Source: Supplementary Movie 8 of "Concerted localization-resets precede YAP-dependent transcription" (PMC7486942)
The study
The authors tag the cell's own YAP, a transcriptional regulator that moves between nucleus and cytoplasm, with eGFP by CRISPR knock-in, and follow it live in human breast epithelial cells (MCF10A) under different signals.

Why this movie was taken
It belongs to the tests of intracellular calcium release. Cells get thapsigargin (1 µM in the methods), which raises intracellular calcium. Three panels side by side, labelled in the frames: MCF10A (left); MCF10A + Go6976, a protein kinase C inhibitor given for 2 h beforehand (middle); MCF10A + LamΔ50, overexpressing a lamin A variant that makes the nucleus more rigid (right). Grey signal is taken to be YAP-eGFP; brighter means more YAP. The paper notes that YAP is excluded from nucleoli. The printed clock runs from 0 to 120 min over 25 frames, about 5 min apart if evenly spaced. Scale bars 20 µm. Whether the 0 min frame is just before or just after thapsigargin is not stated.

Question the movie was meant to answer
Does the distribution of YAP between nucleus and cytoplasm change over time after thapsigargin, and does it differ among the three conditions?

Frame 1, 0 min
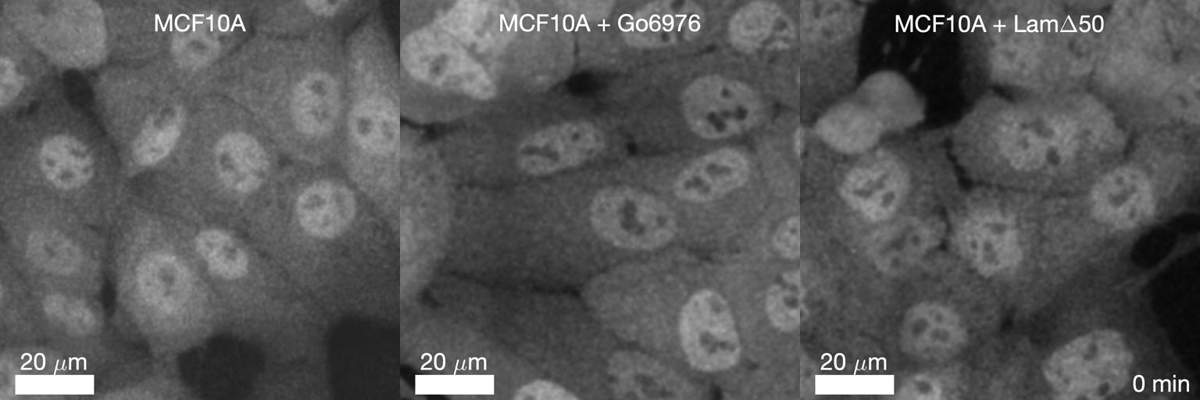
MCF10A cells form an adherent epithelial sheet in which YAP shuttles continuously between cytoplasm and nucleus. In the nucleus YAP drives transcription mainly by binding TEAD factors; when LATS kinases phosphorylate it, 14-3-3 proteins help hold it in the cytoplasm. The eGFP signal therefore reports the balance of import, export and retention, not transcription itself. Thapsigargin blocks the SERCA pump, so calcium leaking from the ER is no longer recovered and cytosolic calcium rises. The experiment asks whether that rise shifts YAP, and whether the shift needs calcium-dependent protein kinase C (the target of Go6976) or a deformable nucleus, which LamΔ50 (progerin, PMC7529416) stiffens.

At 0 min, YAP is moderately enriched in most nuclei in all three conditions, with a substantial cytoplasmic pool and nucleoli standing out as YAP-poor holes. Neither Go6976 nor LamΔ50 has abolished nuclear YAP. Enrichment varies between neighbours in every field. Some LamΔ50 nuclei have uneven edges, perhaps from the altered lamina, and modest contrast, but the spread cell facing the larger gap has a strongly YAP-rich nucleus, more than twice its thin cytoplasm. Beside the other gap in that sheet, two touching, rounded cells hold YAP almost uniformly; they are possibly daughters finishing division, although detaching cells could look similar. This is probably close to the starting state, but any very early drug effect cannot be excluded.

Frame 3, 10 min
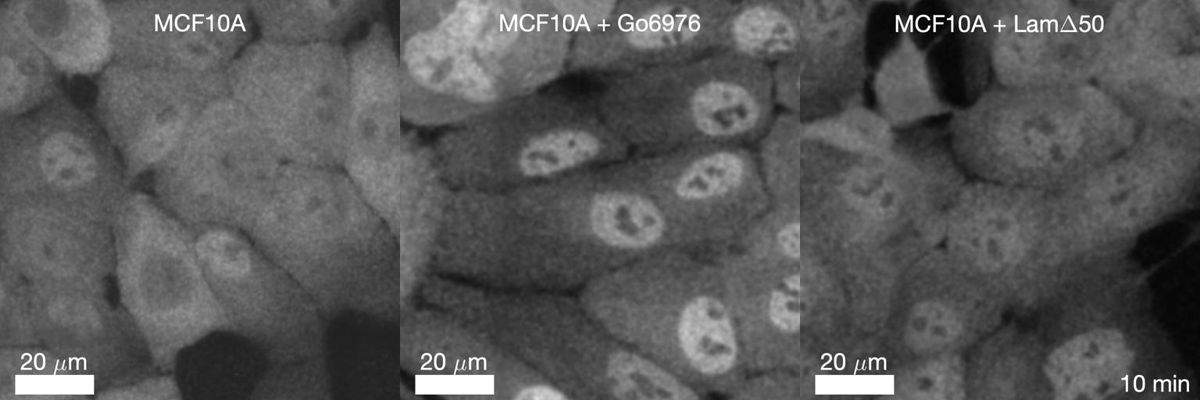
Control cells are moving YAP out of their nuclei, which places thapsigargin's effect within this interval. Nuclear enrichment is already fading at 5 min, and by 10 min most nuclei blend into the cytoplasm; a few, such as the cell beside the gap, are now YAP-poor. The cytoplasm stays bright or brightens, so this is redistribution through nuclear pores, not degradation. Neighbours differ, since some nuclei stay enriched.

Go6976 cells keep YAP nuclear, and their contrast with the cytoplasm rises sharply. Four of five measurable nuclei shrink by about a fifth to a quarter in area, and their brightness gain roughly matches that loss, so they may be concentrating the YAP they hold rather than importing more. Calcium-driven contraction probably squeezes these cells, in which case thapsigargin is acting on them and PKC inhibition blocks mainly the YAP exit. In glioblastoma cells, calcium entry acts through PKC-βII to activate the Hippo kinases (PMC7564716), so the same route is plausible here, though phosphorylation is not visible.

Most LamΔ50 cells also lose nuclear YAP, but none of the interphase nuclei measured has dropped below its cytoplasm, and the spread cell by the larger gap does not change; a stiff nucleus may limit or slow the response. The paired cells have separated and are re-spreading, which favours daughters over detaching cells.

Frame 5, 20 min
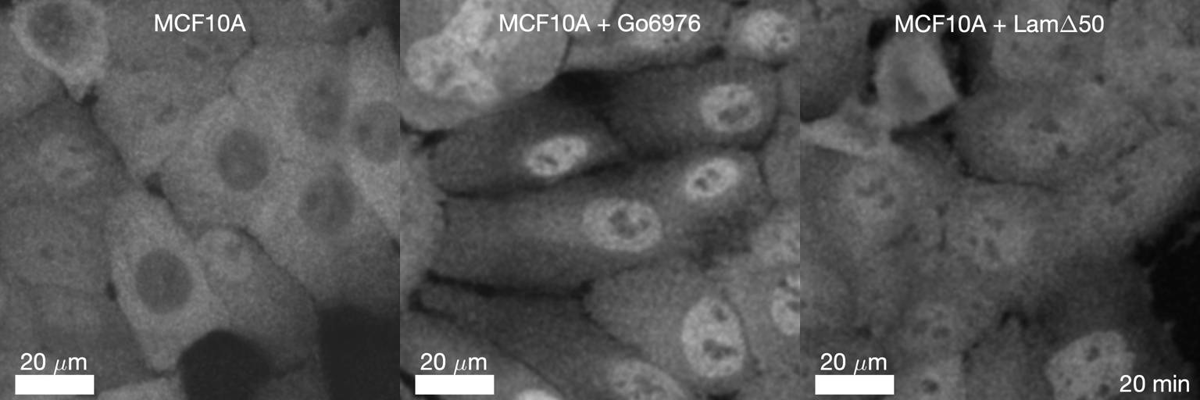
Control cells are now going past equalisation into YAP exclusion. In the cluster of cells that had blended nuclei at 10 min, nuclei are darkening at 15 min and are clearly YAP-poor by 20 min, at roughly 0.6-0.75 of their cytoplasm, with nucleoli hard to make out because the surrounding nucleoplasm has dropped too. Passive mixing would stop at equal levels, so net export or cytoplasmic retention, probably 14-3-3 binding of phosphorylated YAP, must now outweigh import. Several neighbours lose YAP too, but their nuclei remain near equal or modestly enriched.

LamΔ50 nuclei mostly stall near equality, with nucleoli still visible, and the nucleus of the spread cell beside the larger gap stays strongly enriched. This fits a stiff lamina limiting YAP loss, but the mechanism is not visible, and some control neighbours stop at similar levels. One of the presumed daughters has a YAP-poor nucleus, so exclusion is possible here.

Go6976 cells keep YAP nuclear while they continue to pull apart: the gap between two of them widens from about 40 to 110 µm², and clefts open along their borders. The narrow cell beside that gap compacts its nucleus to under two-thirds of its starting area and its contrast still climbs. The central and lower nuclei soften from their 10 min peak as the central one re-expands. Contraction and relaxation thus track nuclear YAP concentration here, without the exit seen in control.

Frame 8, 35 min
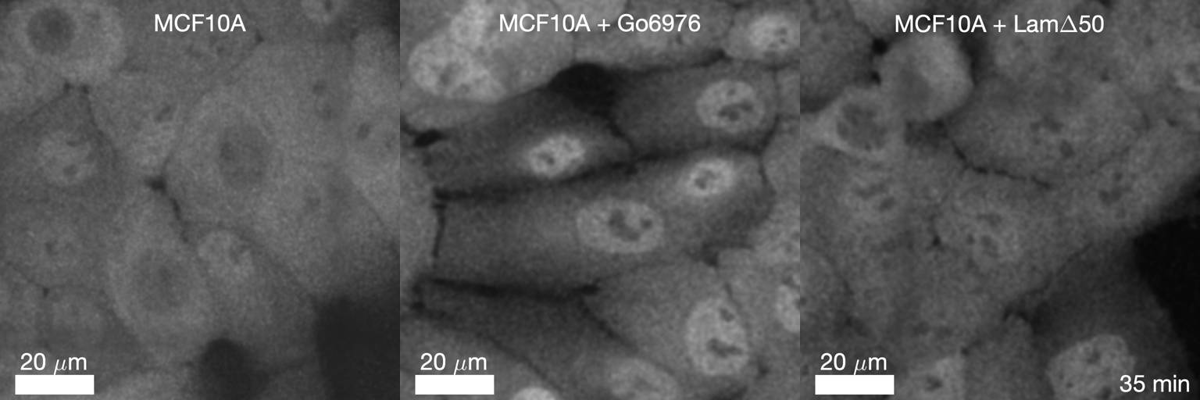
Control cells have started to reverse the response. YAP exclusion is still clear at 25 min, then the nuclei that were darkest at 20 min fade toward cytoplasmic levels by 35 min, most strikingly in the narrow cell by the gap. That cell also widens, its cytoplasm dims and the gap shrinks, suggesting that a contracted cell is re-spreading. Uniform thinning or bleaching would dim the cell without closing the nucleus-to-cytoplasm difference, so import is probably regaining ground. Thapsigargin blocks ER refilling, but plasma-membrane pumps can still extrude calcium; phosphatases could then release YAP from 14-3-3. Calcium itself is not visible here. The neighbours that never became YAP-poor hold a nearly steady, modest enrichment, so they respond more weakly rather than later.

LamΔ50 cells largely remain near equality or slightly enriched, while one presumed daughter's nucleus becomes more distinctly YAP-poor, perhaps still re-importing YAP after division; flattening of this recently rounded cell could also make its nucleus easier to resolve. Go6976 cells stay YAP-nuclear. Their central nucleus has re-expanded and its contrast has fallen back to about its 0 min level, whereas the narrow cell keeps a compact, strongly YAP-rich nucleus and the gap beside it goes on widening. PKC inhibition still prevents the large exit.

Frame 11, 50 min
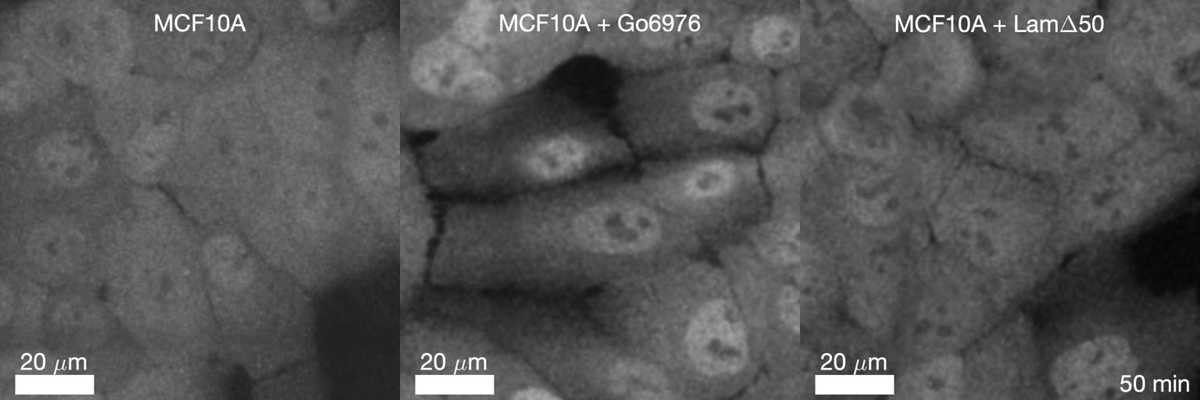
Control cells are completing the return from YAP exclusion, so the response is transient even though thapsigargin blocks SERCA essentially irreversibly. The nuclei still YAP-poor at 35 min fade by 40 min and mostly match the cytoplasm by about 45 min; the rounded cell at the upper edge lags and is only approaching equality at 50 min. By then some nuclei show slight enrichment, with nucleoli again visible as small holes because the surrounding nucleoplasm has refilled. The weak responders keep the enrichment they never lost. The small gap nearly closes as its neighbours re-spread, while the cell edge at the larger gap retreats by about 6 µm. Import again balances or outweighs export, probably as LATS signalling wanes, though neither calcium nor phosphorylation is visible.

In the LamΔ50 sheet, the rounder presumed daughter equalises by about 45 min, while its partner refills more slowly and keeps a dark patch, possibly nucleolar. Slow post-division import, a delayed calcium response, or flattening that exposes an already YAP-poor nucleus could each explain this. Most neighbours stay near equality or mildly enriched.

Go6976 cells remain YAP-nuclear, with no excursion into exclusion. Their own, opposite excursion is now subsiding: compacted nuclei are enlarging and contrast is falling from its early peak, although the gap between two cells is near its widest. This strengthens the case for PKC in the exit step while showing that these cells also respond transiently.

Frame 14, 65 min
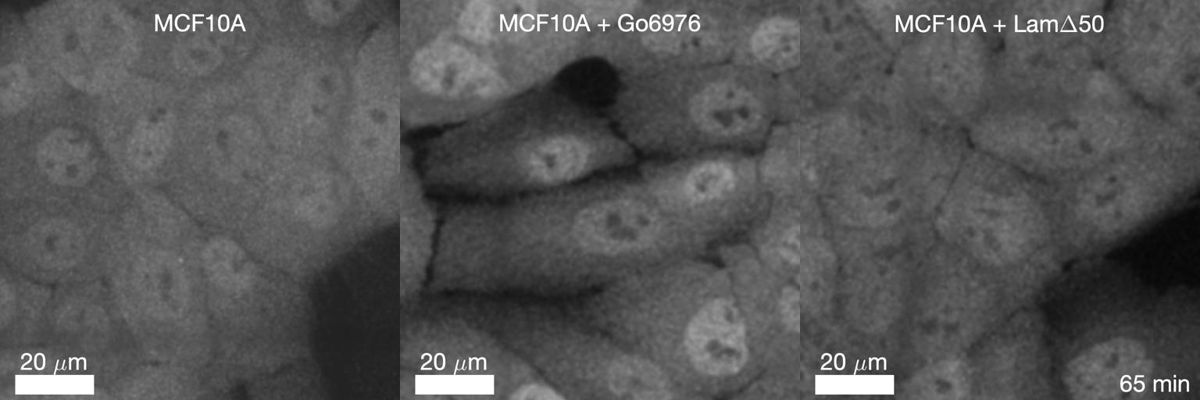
Control cells have moved from equalised YAP to modest nuclear accumulation. Nuclei in the formerly excluded cluster, still barely distinguishable at 50 min, gradually emerge above their cytoplasm by 60-65 min, with YAP-poor nucleoli outlined again. The weak responders hold their enrichment. Refilling is slower than the initial exit, as expected if retained YAP is released gradually, probably by dephosphorylation, while import continues. The narrow clefts between cells close, but the edge facing the large gap retreats by another 8 µm or so, so YAP re-entry does not require uniform spreading.

In the LamΔ50 sheet, the slower presumed daughter loses its dark nuclear patch by about 60 min and blends with its neighbours. This makes residual YAP exclusion likelier than a nucleolus. The central nucleus stays mildly enriched and most others stay near equality, so the sheet shows no general recovery of nuclear YAP.

Go6976 cells keep YAP nuclear while their early gain continues to subside. The largest change is in the narrow cell, whose nucleus enlarges and loses contrast as the gap beside it begins to narrow; the central nucleus is already steady near its starting contrast. This looks like relaxation from a contracted state rather than a delayed exit.

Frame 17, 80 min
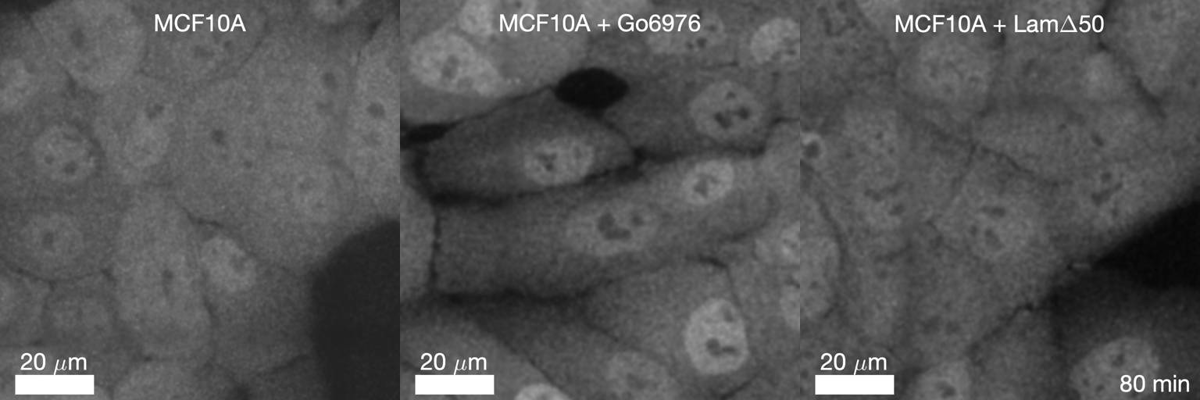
Control cells have reached a plateau rather than continuing to accumulate nuclear YAP. Enrichment jumps across the field at 70 min, even in cells that had been steady, then weakens through 75 min, and by 80 min many nuclei again nearly match their cytoplasm, though a few remain modestly enriched. Cell borders and nucleoli sharpen at 70 min too, so a focus shift probably contributes; a brief synchronised pulse of import cannot be excluded. No nuclei return to clear exclusion, which suggests import and export stay near balance, without a second strong exit.

Go6976 cells retain nuclear YAP, but contrast keeps falling in the narrow cell beside the small gap, mainly because its enlarging nucleus dims while its cytoplasm barely brightens. Its nucleus is now close to its size at 0 min and its enrichment only a little above the starting level. That cell and its upper neighbour close the cleft between them while the gap flattens, so the cells are probably relaxing from their earlier contraction; this is not the rapid exit seen in control.

LamΔ50 cells stay near equality or mildly enriched, the central nucleus among the latter, so they show no sustained gain.

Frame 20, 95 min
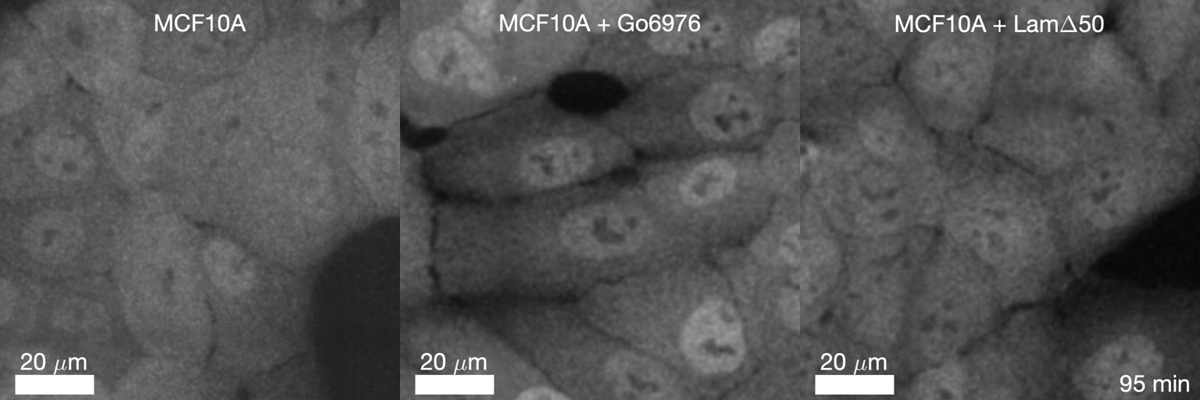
Control cells are holding the post-response plateau. YAP stays mildly enriched in several nuclei, including the one nearest the large gap, while in the broad central cells it nearly matches the cytoplasm. Small rises and falls between neighbouring time points do not persist, so they are no evidence of renewed oscillation. Import and export appear close to balance, with no second exclusion even though SERCA is presumably still blocked.

Go6976 cells also keep YAP nuclear and nucleoli sharp. The narrow cell beside the small gap loses a little more contrast until about 90 min and then levels off near its 0 min value, which fits the end of relaxation and argues against a delayed exit.

The LamΔ50 sheet changes most, though locally. One nucleus that was diffuse at 80 min becomes compact and mildly YAP-enriched by 95 min; from its position beside the rounded cell it is probably that of the slower presumed daughter, which had been YAP-poor until about 55 min. Dark clefts open at the corners of the rounded cell, the other presumed daughter. Local contraction or a change in cell height could reshape these borders and bring the nucleus into better focus; real YAP import, completing its return from exclusion, is possible too. Most other nuclei remain near equality, so this is not a sheet-wide recovery.

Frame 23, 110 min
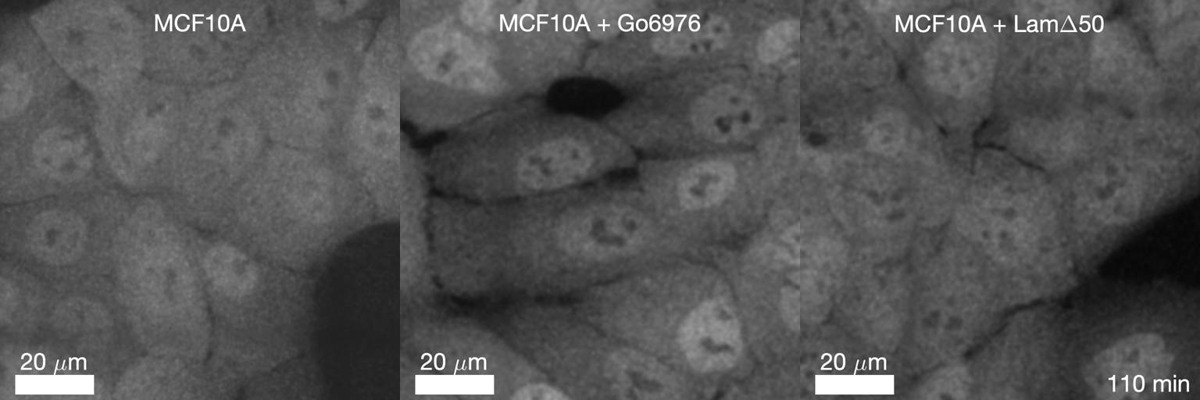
Control cells remain near import-export balance, with YAP perhaps edging back into the nuclei of the broad central cells. Those nuclei nearly matched their cytoplasm through 105 min, but at 110 min one stands out as mildly YAP-enriched around its nucleoli. Cell borders sharpen at the same time, so a focus shift could produce much of this contrast; a single time point does not establish renewed import. Nuclei that were already enriched stay so, and none returns to exclusion.

The main change in the LamΔ50 sheet is at a junction where several cells meet: a thin cleft develops into a sharper, branched gap, and another small gap opens farther along the sheet by 105 min. Neighbouring cells are probably pulling or retracting locally. The adjacent nuclei stay near equality or mildly enriched, so this remodelling brings no clear YAP shift. The compact nucleus noted at 95 min keeps its modest enrichment.

Go6976 cells still hold YAP in their nuclei while their clefts change only slightly, so no late exit has emerged under PKC inhibition.

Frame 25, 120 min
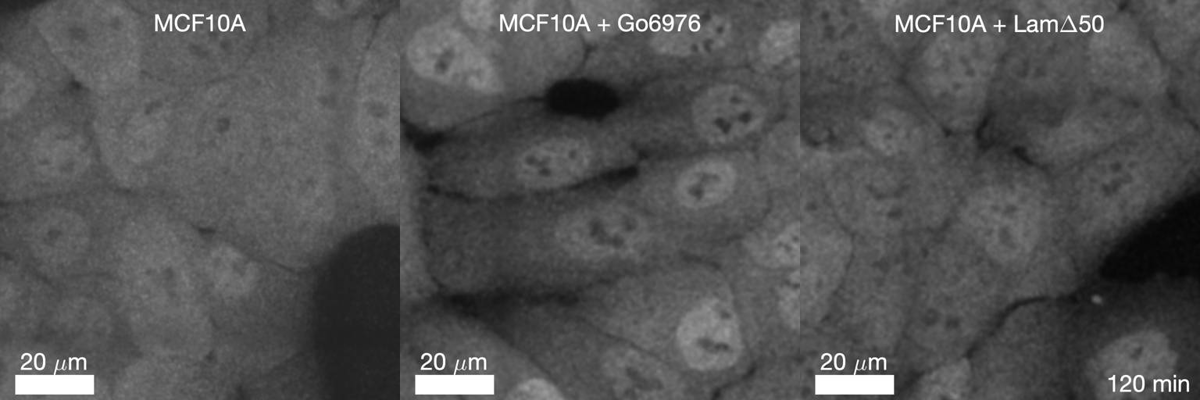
Control cells end the movie near import-export balance. The mild YAP enrichment seen at 110 min in the broad central cells does not last: it weakens by 115 min, and by 120 min their nuclei nearly match the cytoplasm, as borders also soften, so focus probably explains most of it. Smaller neighbours remain mildly enriched, and none returns to exclusion.

In the LamΔ50 sheet, the branched cleft narrows along one arm, then a separate pocket opens beside the elongated cell as it draws back, so these contacts are still remodelling. The large nucleus below looks rounder but keeps the same mild enrichment.

Go6976 cells still keep YAP nuclear, at about the contrast they had at 0 min in most of the nuclei that can be followed.

Over two hours, thapsigargin thus drives a transient exit in control cells, strong in six of ten measurable nuclei. Go6976 prevents it, consistent with a PKC requirement, and those cells instead show a transient rise in nuclear YAP contrast as their nuclei shrink and re-expand. LamΔ50 cells respond more weakly and unevenly, and the spread cell at the larger gap keeps its nuclear enrichment throughout. Some control neighbours also stop short of exclusion, so with one field per condition no firm conclusion about nuclear stiffness follows.

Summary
YAP shuttles continuously through nuclear pores, so its distribution reports the balance of import, export and retention. Thapsigargin blocks SERCA and raises cytosolic calcium, which probably activates PKC and then LATS, as reported for calcium entry in glioblastoma cells (PMC7564716); phosphorylated YAP is held in the cytoplasm by 14-3-3. None of these intermediates is visible here.

At 0 min most nuclei in all conditions were YAP-enriched. Control nuclei faded by 5-10 min, and six of ten measurable nuclei became YAP-poor, lowest at about 20-25 min (0.56-0.74 of cytoplasm), while their neighbours lost enrichment but stayed at or above equality. The cluster mostly re-equalised by about 45 min, regained modest enrichment by about 65 min, then held a plateau to 120 min without a second exclusion. Import therefore recovered relative to export, although SERCA was presumably still blocked.

Go6976 cells kept YAP nuclear throughout, but they did respond. Four of five measurable nuclei shrank by roughly a quarter to a third within 10-20 min, gaps opened between cells, and nuclear contrast rose; nuclei then re-expanded and contrast returned to about its starting level, last in the narrow cell by the gap (about 90 min). LamΔ50 cells lost much of their enrichment by 20 min but mostly stopped near equality, and the spread cell at the larger gap did not change; two presumed daughters showed temporary exclusion. Later enrichment was mild and uneven.

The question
Partly answered. The movie shows clearly that YAP distribution changes over time in control cells: enriched at 0 min, excluded in several cells at 20 min, and modestly enriched again at 65 min, but still below the starting contrast at 95 and 120 min. In the study's Supplementary Movie 3, a highlighted MCF10A cell moves YAP in and out over hours while most neighbours stay enriched; here neighbours change together within 20 min, which points to the drug. The difference with Go6976 is also clear, because its nuclei stay enriched in every frame and move the opposite way early on. This supports a need for Go6976-sensitive kinases, probably conventional PKC.

LamΔ50 differs less decisively. None of its six measurable interphase nuclei went clearly below its cytoplasm, but four of ten control nuclei did not either. There is one field per condition, no vehicle control in this movie, and no measure of calcium or nuclear stiffness, so mechanism remains open.

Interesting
1. Control YAP recovers only partly, and many central nuclei nearly match their cytoplasm at 120 min. The cells may settle at a new set point with residual LATS activity, although focus drift and changing cell thickness also alter contrast. Confidence: moderate. Test: ratio measurements in three-dimensional stacks with vehicle controls, plus phospho-YAP time courses.

2. Go6976 cells contract around their nuclei while YAP stays in. The early gain in nuclear brightness roughly matches the loss of nuclear area, so shrinkage may concentrate YAP without extra import. Calcium may thus drive contraction independently of Go6976-sensitive PKC; in other cells, calcium builds an actin rim around the nucleus within minutes (PMC12868199). Confidence: good for the transient, low to moderate for its cause. Test: co-image an inert fluorescent protein, actin and calcium, and add myosin or INF2 inhibition.

3. Neighbouring control cells respond very differently: strong exclusion occurs in a cluster, and in the narrow cell by the gap its reversal accompanies re-spreading. Local calcium, contractility or cell-cycle state could set response strength; the presumed LamΔ50 daughters hint at the last. Confidence: good for heterogeneity, low for cause. Test: image calcium, YAP and a cell-cycle reporter together, and perturb contractility.

